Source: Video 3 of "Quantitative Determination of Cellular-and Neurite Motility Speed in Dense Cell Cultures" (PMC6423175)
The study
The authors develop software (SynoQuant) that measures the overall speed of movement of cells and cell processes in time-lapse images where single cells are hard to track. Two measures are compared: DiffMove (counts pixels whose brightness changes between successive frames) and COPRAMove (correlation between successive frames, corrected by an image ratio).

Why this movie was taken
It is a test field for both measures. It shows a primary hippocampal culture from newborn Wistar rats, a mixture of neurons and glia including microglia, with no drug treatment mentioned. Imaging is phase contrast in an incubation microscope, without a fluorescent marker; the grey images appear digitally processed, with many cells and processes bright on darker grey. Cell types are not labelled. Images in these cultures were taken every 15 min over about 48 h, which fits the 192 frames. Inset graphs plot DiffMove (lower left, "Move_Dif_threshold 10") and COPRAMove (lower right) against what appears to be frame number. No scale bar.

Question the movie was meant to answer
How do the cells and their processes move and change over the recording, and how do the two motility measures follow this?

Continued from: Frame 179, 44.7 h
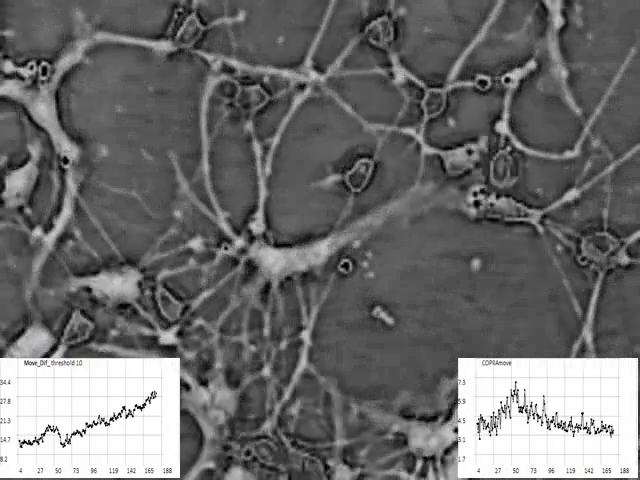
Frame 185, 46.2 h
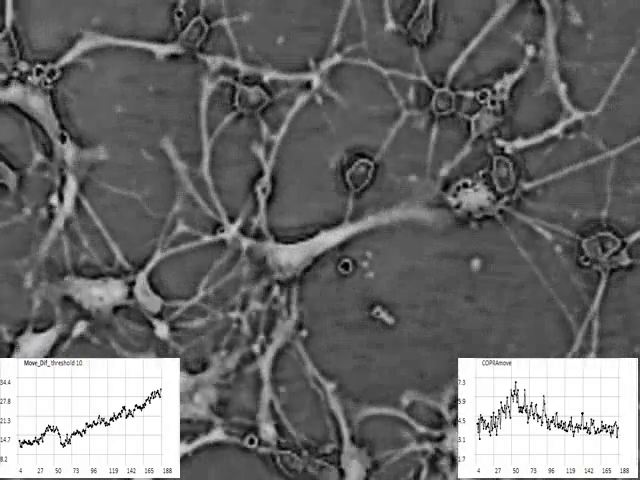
The central cluster's thick arm completes its crossing and reaches the vacuolated soma, but the daughter cell does not stay to form the bridge. The daughter moves upward from 45.0 h and joins the small somata at the right-hand junction by about 46.0 h, sending processes up and down. The vacuolated soma meanwhile shifts toward the arm's tip, touches or nearly touches it by 45.7 h and rounds, so both sides close the gap. Nearby, the curved process has lost its upper attachment and straightens, probably as tension is released.

Below the cluster, a thick arm climbs from the lower cable from 45.0 h, and thin vertical neurites gather beside it into fewer bundles. The upright cell near the horizontal cable thickens, then curves into an arch continuous with a strand to the cluster as parallel strands merge. Zippering with actin-driven protrusion would explain both.

The soma I described as immigrating appears to descend until about 45.5 h, then climb back upward, so it was exploring. DiffMove stays near its maximum; COPRAMove remains low.

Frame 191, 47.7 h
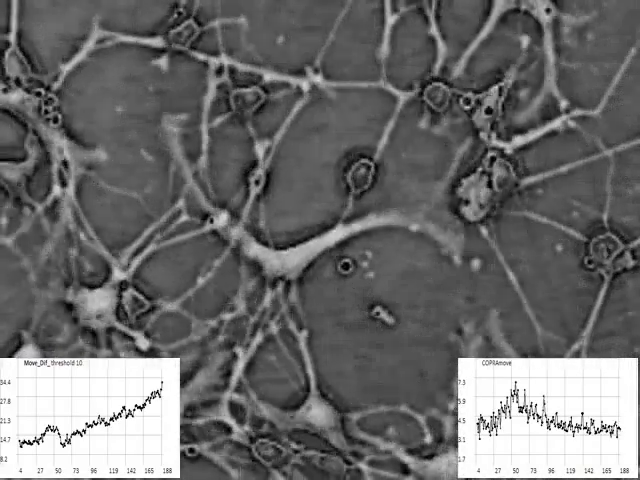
The central cluster's thick arm fails to secure a bridge to the vacuolated soma, so its apparent arrival at 46.2 h was no lasting attachment. Its tip fans out by 46.7 h, then turns downward from 47.2 h, while the soma slides up and compacts against its oval neighbour. This fits a broad actin-driven front that probes but adheres weakly.

Below the cluster, a large soma climbs its process and from 47.2 h sends out a side arm that joins the neighbouring strand by 47.5 h, making a triangular frame under probable tension. Near the horizontal cable, the arched cell contracts into a small angular soma as its strand straightens, while the broad cell beside it becomes compact and star-shaped.

The upper cable's curved right link straightens into a Y-junction above the suspended cell, also suggesting tension. DiffMove jumps to its maximum by 46.7 h while COPRAMove stays low; neither plot visibly advances afterward, so they cannot follow the last hour.

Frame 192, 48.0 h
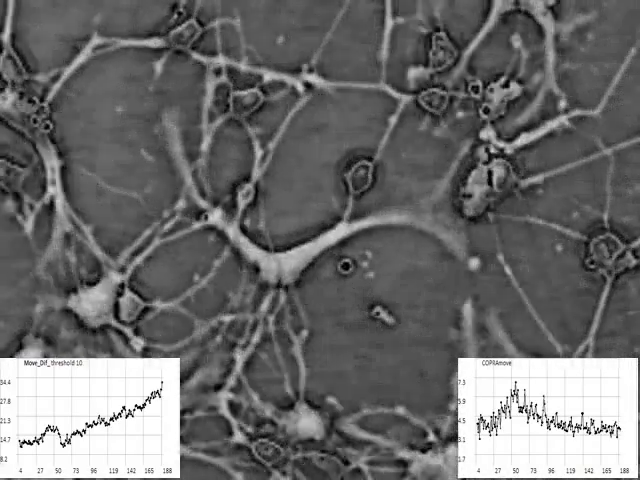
The network is still remodelling at the end of the recording, with contraction and bundling most evident at the left. There the loose strands of the thick descending bundle close into one compact cable, the gap between them disappears and its rightward stump withdraws, probably through adhesive zippering. The central cluster's upper-left arm loses its broad T-shaped tip and narrows, fitting collapse of a weakly adherent actin front.

Below the cluster, the large soma rounds, moves down and loses its side arms, so the triangular frame I described at 47.7 h was brief. A soma appears on the strand above the right-hand round cell, probably having descended along it, while that cell flattens. The cluster's long arm keeps its fanned tip but still does not clearly connect with the vacuolated soma.

Neither plot advances. Over the whole recording DiffMove more than doubles, whereas COPRAMove peaks early and returns near its starting level. The share of the field holding cells and processes grows from about 23% to about 40%, and changing pixels per occupied area stay nearly constant after about 19 h. DiffMove's later rise therefore mainly follows occupancy and need not mean faster cells.

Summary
Cells in this hippocampal culture crawl, pull and divide on a shared network of adherent processes, and in doing so keep rebuilding it. Probably, actin protrusion drives new arms, actomyosin draws somata into them, tension straightens strands and adhesion zippers neighbours together. The field begins as sparse, long processes with a few somata. A broad granular cell, probably a phagocyte, moves through from about 8.5 to 13 h as more than half the particles along its path disappear, then slides into the lower cluster, which contracts out of the field by 14 h. Large, probably glial cells then climb back from below and repopulate the network from about 19 h, and a multipolar cell slides into its own arm at 25–27 h. Three probable divisions follow near 31, 34.5 and 38.5 h, the last in that multipolar cell; a fourth, in the lower cluster near 35.5 h, is possible. One probable daughter repeatedly reverses polarity and crosses to the right-hand network by 44 h. The central cluster's thick arm grows across the open area by about 46 h without a lasting attachment. By 48 h, thick cells and cables fill much of the formerly sparse field.

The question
The movie answers the question partly. Movement clearly continues throughout: somata glide along processes, arms extend and withdraw, and cables merge (compare 0.0, 27.1, 36.7 and 48.0 h). DiffMove starts near 14, stays high from about 9.5 to 12 h, falls slightly below its start by 14 h as the granular cell and lower cluster leave the field, then climbs to about 34. COPRAMove peaks near 12.5 h, then declines to roughly its starting level. Both therefore register the early activity, but later they diverge. The share of the visible field holding cells and processes grows from about 23% to 40%. Changing pixels per occupied area rise by about a quarter between the first hours and 19 h, then stay flat, so DiffMove's later climb mostly tracks occupancy rather than faster movement. In a wider recording of the same culture, changing pixels rise only about 1.7-fold, so this field exaggerates the trend. No cell speeds or cell labels show which measure is more accurate, and neither plot visibly advances after about 47 h.

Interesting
1. Cells that glide along processes like migrating neurons later probably divide (30.9–31.7, 34.2–34.7 and 38.2–39.0 h). In the first and third cases processes persist through the compaction, and in the third one daughter keeps the parent's long arm. These may be glia or precursors that keep their anchorage during mitosis. Confidence is moderate, because each split falls between frames. Histone-GFP imaging every 1–2 min, followed by staining for Olig2, GFAP, Iba1 and doublecortin, would test this.

2. Separate processes merge into single strands, as when the central neurite's upper branches close by 29.2 h and the left bundle closes by 48.0 h. In olfactory axon cultures such zippering reflects shaft adhesion competing with tension, which opposes it [PMC5478281]. I am fairly sure of the merging here, less of its cause. NCAM blockade, blebbistatin and laser cutting with recoil measurement could separate the two.

3. The thick free-ended process flattens into a veil and then goes, just after the probable daughter cell reaches it (44.0–44.7 h), but its own soma is sliding into it at the same time. Contact repulsion is possible, yet soma translocation explains this one event at least as well. Many scored contacts, compared with matched non-contact periods and with Eph or Rho-kinase inhibition, would help.

